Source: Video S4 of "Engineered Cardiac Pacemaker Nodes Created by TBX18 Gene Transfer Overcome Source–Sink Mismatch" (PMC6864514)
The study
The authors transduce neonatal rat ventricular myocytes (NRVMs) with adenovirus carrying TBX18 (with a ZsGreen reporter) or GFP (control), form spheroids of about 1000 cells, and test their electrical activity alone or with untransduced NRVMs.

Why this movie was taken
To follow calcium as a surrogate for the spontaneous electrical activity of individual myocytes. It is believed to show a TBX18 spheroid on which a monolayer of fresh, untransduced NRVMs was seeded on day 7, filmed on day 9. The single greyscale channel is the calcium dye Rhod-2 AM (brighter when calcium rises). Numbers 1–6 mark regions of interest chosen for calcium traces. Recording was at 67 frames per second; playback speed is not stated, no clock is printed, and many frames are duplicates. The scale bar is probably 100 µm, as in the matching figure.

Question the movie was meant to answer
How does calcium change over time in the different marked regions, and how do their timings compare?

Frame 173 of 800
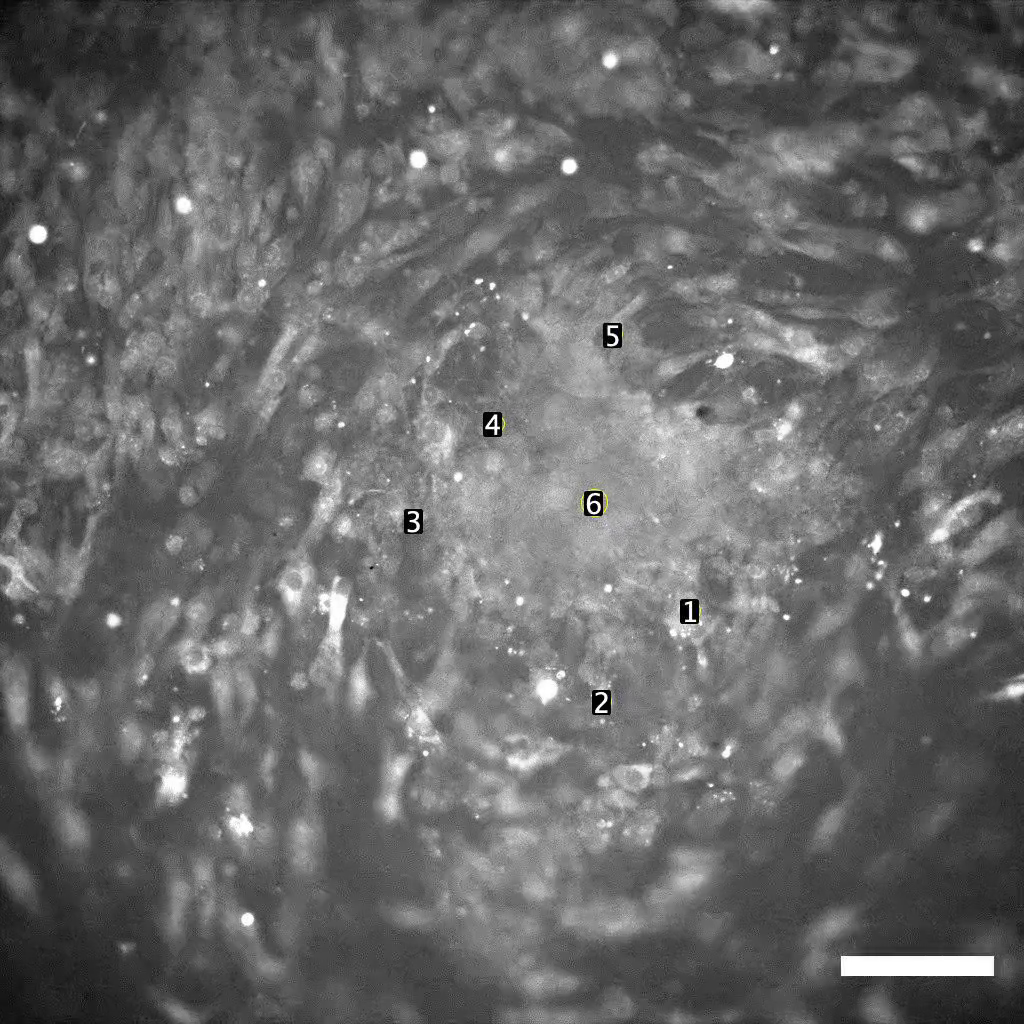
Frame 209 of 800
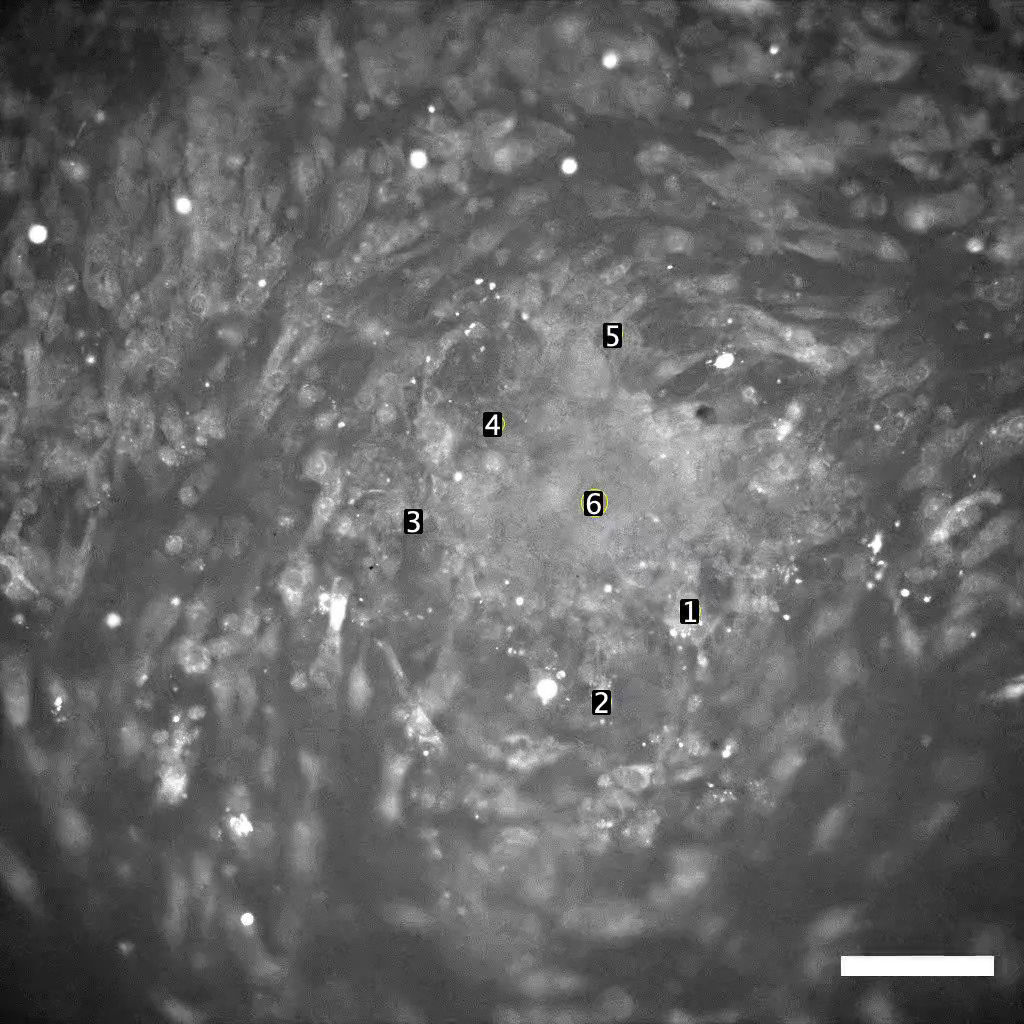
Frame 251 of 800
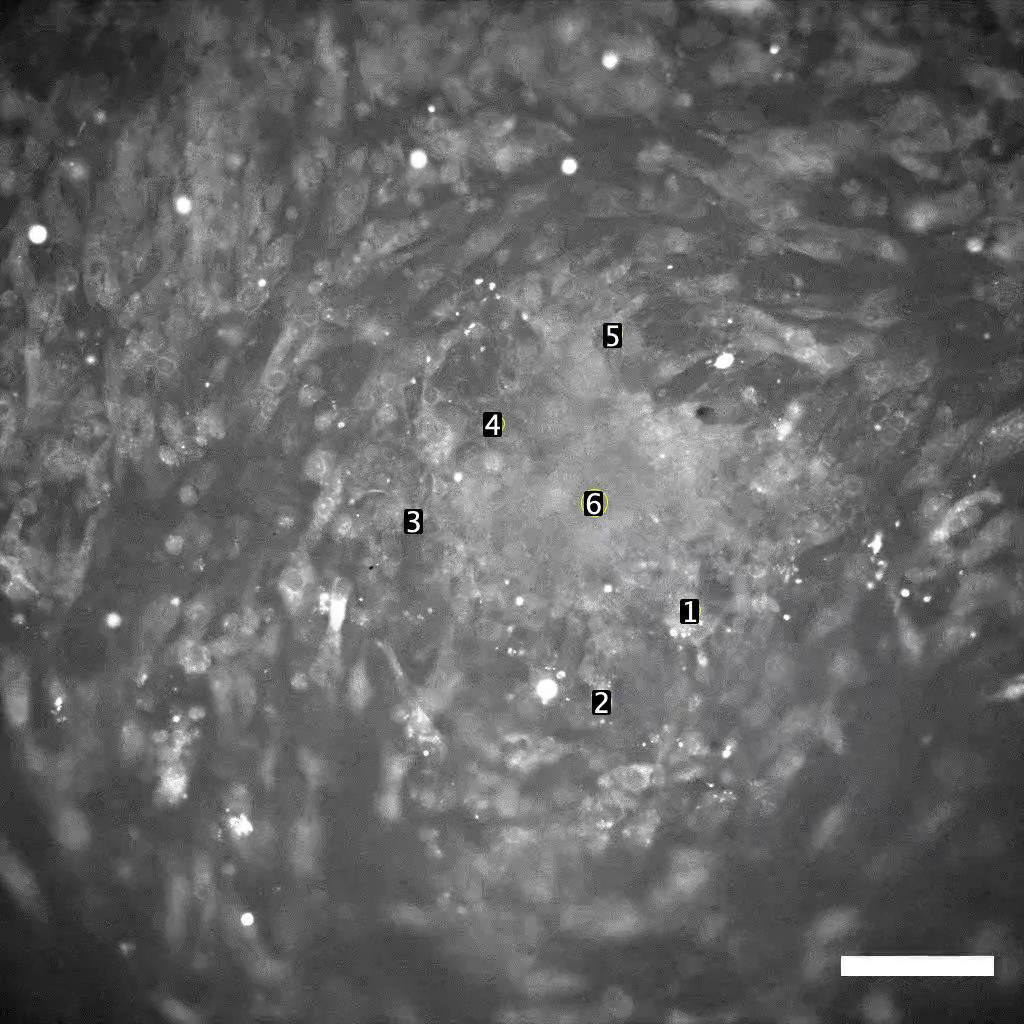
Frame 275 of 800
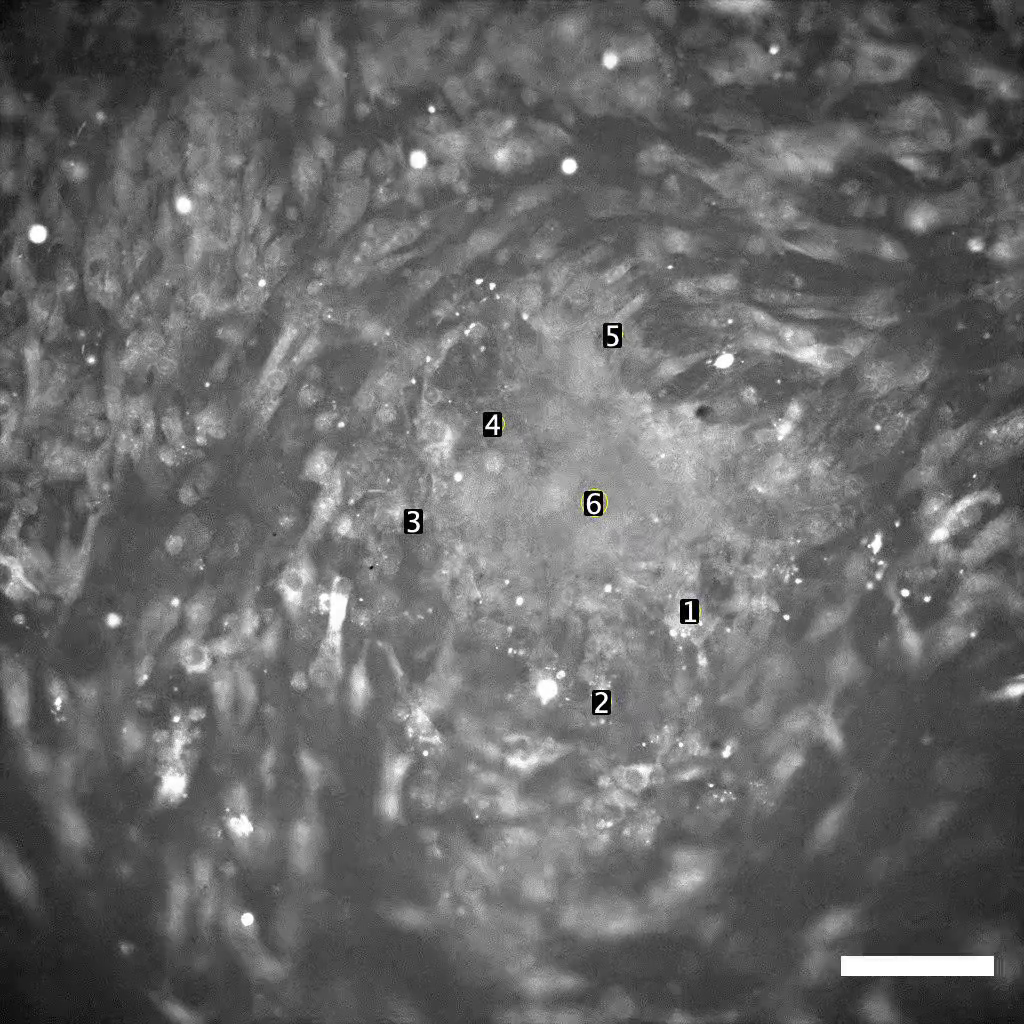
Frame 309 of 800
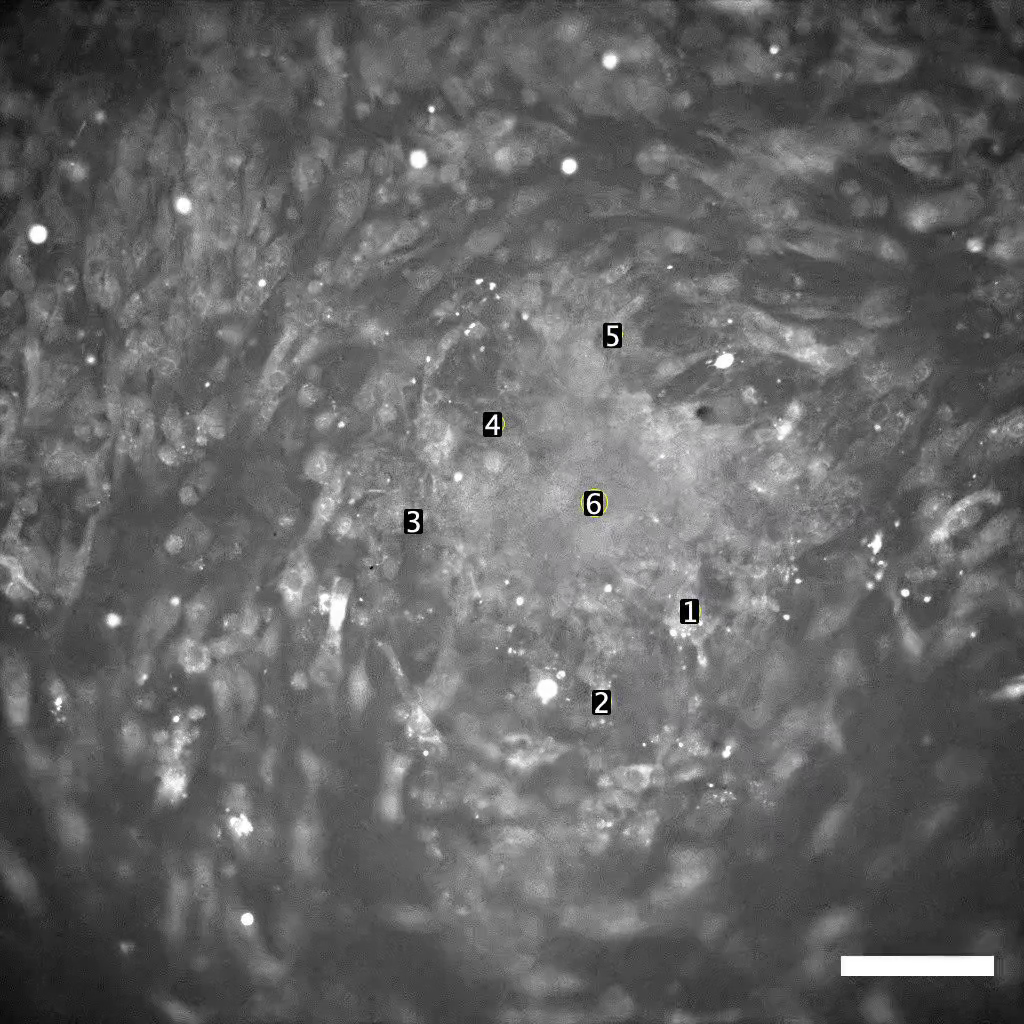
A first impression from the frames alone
The leading side of the beat reverses during the recording. Measured in the notes: in beats 2 and 4 (frames 149, 347) the sheet beyond regions 3 and 4 is at about 80-85% of peak, while the core (region 6) is at 33-43% and the sheet beyond region 1 at 29-43%. In beat 6 (frame 695) region 1 is at 50%, the core at 36-38% and the sheet beyond regions 3 and 4 at only 9%. Beat 5 also begins on the region 1 side. A line-by-line camera readout gives the same bias at a given image height on every beat, so it cannot reverse the order. Inference: the dominant trigger moved from the sheet to the spheroid's margin or to cells beside it. Shifts of leading site are known in the sinoatrial node and in neonatal myocyte sheets. A switch between sheet-led and spheroid-side-led beats within one field bears directly on whether an engineered spheroid can capture its surroundings.

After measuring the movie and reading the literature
The beat's starting side flips late on
In heart cells seeded over an engineered pacemaker cluster, the first four beats reach the left side first, the sixth clearly starts on the right and lower side that includes the cluster, and the fifth looks intermediate.

Limits first. There are six beats, one field and one change of direction. Raw frames, voltage and the ZsGreen reporter are unavailable, so which cells trigger a beat cannot be tested, and one of the two supposedly reversed beats is only partly reversed.

The clip is the TBX18 coculture: its field and six-beat rhythm match Fig 4h,i. Beats 1-4 reach the left before the right in 4 of 4 cases. Beats 2 and 4 were caught mid-upstroke: at one image height the left stood at 0.69 and 0.74 of peak, the spheroid core at 0.46 and 0.52, the right at 0.31 and 0.46. Beat 6 does the opposite: in frame 695 the left is at 0.12, the core at 0.41, the right at 0.33.

I cut the field into 14 same-height strips, removed the slow pre-beat rise and scaled each region to its own upstroke. The left leads in 13-14 strips in each of beats 1-4. In the earliest frame of beat 6 it leads in 1 of 14 (mean -0.15, quiet-frame SD 0.014). Beat 5 is right-led before the upstroke (0 of 14) but neutral during it (7 of 14). Reversal is therefore clear in 1 of 2 late beats; beat 5 may be a tie between two foci.

The camera reads out from the centre, or behaves as if it does: top and bottom run ahead in several onset frames. This exaggerates the reader's sheet-versus-core contrast but cannot flip left and right within a row.

Where beat 6 begins stays open. Core, right margin, bottom and far right are all early (0.45, 0.42, 0.38, 0.36). A slow calcium rise precedes both late beats and is larger in sheet cells at right and bottom than in the core, which speaks against a purely spheroid origin.

Competition between foci is the likeliest cause, about 70%. The late beats follow the two longest of five intervals, a match with a 1 in 10 chance probability that is also confounded with time and with steadily shrinking transients. In s007, an embedded coculture, beats 1-4 start right of centre and beats 5-6 from a lower-left focus. The GFP coculture keeps one direction in 4 of 4 beats, and s009 in 3 of 3.

The paper scores only synchrony and rate in this assay; leading site is scored in larger constructs, some with mixed origins (Fig 6a). Switching origins, and larger shifts after longer intervals, are known in plain neonatal cultures (PMC9541716; PMC4452796). This is a small, unplotted example of known behaviour.

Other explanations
1. Line-by-line readout. A centre-out bias is present: row-distance term +0.47 and +0.25 in beats 2 and 4, and top right and bottom right ahead of mid right in the GFP coculture. It inflates 'sheet ahead of core' in beats 2 and 4, but cannot flip left and right in one row. Alone: under 5%.

2. Sampling phase plus regional kinetics. Core and right side rise faster. This removes beat 5's reversal in the onset frame. Against it for beat 6: the reversal holds with own-upstroke scaling, but no early-phase mid-row frame exists in beats 1-4 for a phase-matched comparison. Whole explanation: about 8%.

3. Codec or blended frames. Noise regime changes at 395-500 and 640-750, ending at multiples of 250, so beat 6 lies in a differently coded stretch. Against: the ramp before beat 5 crosses the boundary, and both ramps mark the same cells. About 5%.

4. Second focus in untransduced sheet cells right of or below the spheroid, or beyond the field. The ramp is larger there than in the core. About 45%; at least as likely as a spheroid focus.

5. Dye, light or calcium-load rundown producing late ectopic beats. Transients shrink throughout and the ramp appears only late. A possible cause behind rival 4; about 25% as contributor.

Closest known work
Nearest: PMC9541716 (opened): neonatal/fetal murine ventricular monolayers on electrode arrays; origin switched abruptly and often, and longer intervals went with larger changes of origin (Spearman 0.169 in the example). Same: switching, and its link with long intervals. Differs: no pacemaker spheroid, electrodes. Left as new: only that one such change is visible in a TBX18-spheroid coculture at cell scale, with a pre-beat calcium rise before the late beats.

PMC4452796 (opened): neonatal rat monolayers, calcium mapping; 1.3 initiation sites on glass, 2.8 on PDMS, successive sites taking over the drive. Same cells and signal; no spheroid.

PMC6864514 (source, opened): percent of beats from source per culture; no order in this assay.

PMC5877903 (opened): model of scattered pacemaker cells; related theory.

PMC8069964 (abstract only): sinoatrial pacemaker hierarchy.

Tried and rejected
Full reversal in both late beats: narrowed; beat 5's upstroke is neutral once scaled to each region's own rise (7/14 strips). Rows-only readout as full cause: rejected by same-row strips. Core as unique early site: peak-scaled profiles peak in the core, but against the right margin the lead nearly vanishes after own-upstroke scaling (0.45 against 0.42). A long pause alone as cause of the ramp: GFP intervals are longer (218-244 frames) with no ramp, one movie. Asynchronous local transients as trigger: only weak spots in a temporal-variance map, no link shown.

Could not be run: even frames or raw 67 fps data, reporter channel, voltage, phase-matched early frame for the mid rows in beats 1-4.

